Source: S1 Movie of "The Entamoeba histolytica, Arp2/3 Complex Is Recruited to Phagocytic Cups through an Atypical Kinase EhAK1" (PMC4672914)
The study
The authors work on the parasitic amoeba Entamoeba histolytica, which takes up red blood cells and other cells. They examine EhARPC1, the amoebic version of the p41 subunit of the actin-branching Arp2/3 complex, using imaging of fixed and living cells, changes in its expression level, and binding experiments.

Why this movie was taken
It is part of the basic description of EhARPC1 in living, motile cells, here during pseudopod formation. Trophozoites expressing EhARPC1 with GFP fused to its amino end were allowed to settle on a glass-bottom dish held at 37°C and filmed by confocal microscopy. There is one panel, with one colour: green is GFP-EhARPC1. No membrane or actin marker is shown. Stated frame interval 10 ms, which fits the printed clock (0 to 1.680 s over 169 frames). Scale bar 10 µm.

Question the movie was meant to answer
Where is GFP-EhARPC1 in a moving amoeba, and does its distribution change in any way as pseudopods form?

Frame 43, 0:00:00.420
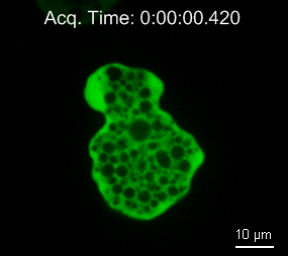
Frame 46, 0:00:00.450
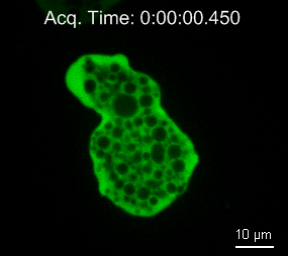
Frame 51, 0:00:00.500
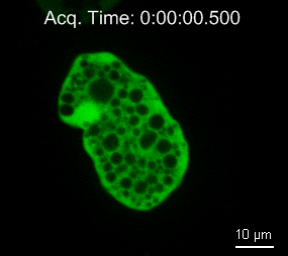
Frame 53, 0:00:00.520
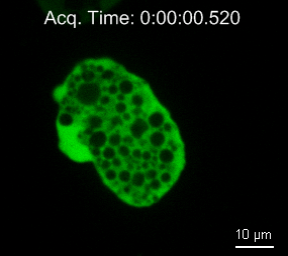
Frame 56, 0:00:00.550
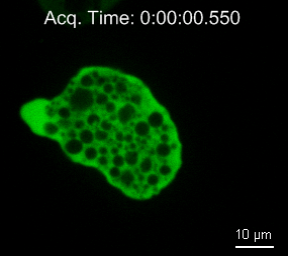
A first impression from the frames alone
The neck crease brightens with EhARPC1 before the cleft bursts outward. At frame 49 the crease is bright and vacuole-poor while still concave; at frame 51 a bright patch occupies much of the former cleft. The cleft of frames 96-97 repeats this before the frame 101 pseudopod. Pre-brightening is hard to explain by inflow into an already growing bleb, so it is the movie's best hint of recruitment before outgrowth, perhaps to curved or tensed membrane. Squeezing out of vacuoles at the crease, or an out-of-plane bleb already overhanging it, would look similar.

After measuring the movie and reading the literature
Bright clefts before outgrowth; cause not shown
In one crawling Entamoeba, two deep clefts held bright cytoplasm carrying a tagged Arp2/3 subunit for about five frames before filling outward, but most equally bright clefts in that cell (14 of 19) did not fill, so brightness there is not shown to announce outgrowth.

What cannot be tested comes first: without a live volume or actin marker, or 3D, this movie cannot say whether the protein is concentrated above plain cytosol. It is also one cell.

The amoeba puts out clear, bright, vacuole-free protrusions that later fill with vacuoles. The first reader saw the crease between an upper lobe and the body brighten before it filled, and suggested that the Arp2/3 subunit EhARPC1 was recruited ahead of outgrowth.

The two named events are real. In frames 47-50 the crease holds the brightest spot in the cell and its bright area reaches 7-9 um2 while still concave; at frame 51 it jumps to 26 um2. A second, weaker cleft does the same in frames 93-97 and fills at 98. Nothing is clipped.

In this cell the event does not generalise. The opposite side of the same neck brightens equally and flattens without a bleb. Among 52 creases, bright ones grew out in 5 of 19 and dim ones in 6 of 33; brightness did not predict outgrowth (AUC 0.57), whereas depth did (0.91). A smaller measuring disc and a stricter definition of outgrowth gave the same answer. The brightness measure does detect edges that have just protruded (0.82). An injected 1-SD effect would be found 75% of the time, a half-SD effect only about a quarter, so small effects remain open.

One result goes against this reading. In the CHO-uptake movie, brightness did go with outgrowth beyond the old outline (7 of 22 creases, AUC 0.92) and depth did not. Five of the seven adjoined the target cell, where the paper already shows enrichment at phagocytic cups; away from it only 2 of 14 grew out, too few to judge. The depth rule is therefore a statement about one cell.

My best reading is that deep clefts fill, and hold ordinary bright peripheral cytoplasm. Vacuole exclusion, tension and pressure are inferred, not tested. The nearest known result is that Dictyostelium blebs preferentially from concave regions (PMC5532237); another paper states that Arp2/3 is not enriched where its blebs occur (PMC5800805), while myosin II does accumulate beforehand (PMC9037949).

Fig 2A of the source arrows the filled patch and the second cleft as pseudopods, but no panel shows the earlier bright crease. What is left as new is the description of two such clefts. The printed 10 ms interval is physically doubtful, so 'before' means a few frames.

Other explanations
1. True EhARPC1 recruitment before outgrowth (about 18%). For: index pocket builds about 4 frames ahead and is the brightest spot in the cell; S3 AUC 0.92, 7 of 22 tracks, although 5 of 7 lie at a phagocytic cup where the paper already reports enrichment. Against: S1 brightness null; right crease; contour brightness falls with concavity (0.85-0.90 concave vs 1.09 convex); the core lies about 2 um inside the edge.
2. Neighbouring cap folds over and seals the cleft (about 10%, index event). For: bright cap beside the cleft at f49-50, continuous with the patch at f51. Against: no trapped dark seam; no such cap evident at the second cleft.
3. Out-of-plane bleb overhanging the crease (about 5%). For: S3 shows a bleb arriving first as blur. Against: notch haze flat, 10-12 grey levels in f42-49; haze AUC 0.41-0.47. Not excluded without 3D.
4. Old retraction cortex gathered at the neck (about 5%): untestable without actin.
5. Display scaling or saturation (<2%): excluded by a check.

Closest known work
Nearest: PMC5532237 (opened), Dictyostelium blebs preferentially from concave regions. Same: concave clefts grow out (S1). Differs: species, F-actin and talin markers.
PMC9037949 (opened): myosin II accumulates before bleb nucleation in Dictyostelium (39 blebs, with actin reference). Same: pre-bleb accumulation. Differs: protein, reference channel.
PMC5800805 (opened): citing Tyson 2014, Arp2/3 is not enriched where blebs occur; actin formed behind them later contains some. Contrary to recruitment.
PMC11302856 (opened): E. histolytica on glass moves by blebs and pseudopods with pressure gradients; no crease result found.
PMC13213987 (opened): curvature-preferring proteins at bleb bases during expansion; different structure and time.
PMC4672914 (source, opened).
Left as new: only the description of two pre-brightened clefts in one Entamoeba cell.

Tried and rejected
Saturation, repeats, splices: none. Brightness as predictor in S1 by contour, peak, disc, slope, smaller disc and hull criterion: no effect found, limited power. Depth-matched (k < -0.2): bright 5/12, dim 6/25, AUC 0.60, undecided, leaning towards the first reader. Haze test for overhang: no support. Time-reversed track null for S1 could not be scored (two or fewer such tracks); the contour version was. S3 replication: went against my reading for brightness and did not replicate depth; partly confounded by prey. S3 free neck: bright, no outgrowth, segmentation unreliable from f124; my visual impression that it was dim was wrong. Searches for an Entamoeba precedent found none.

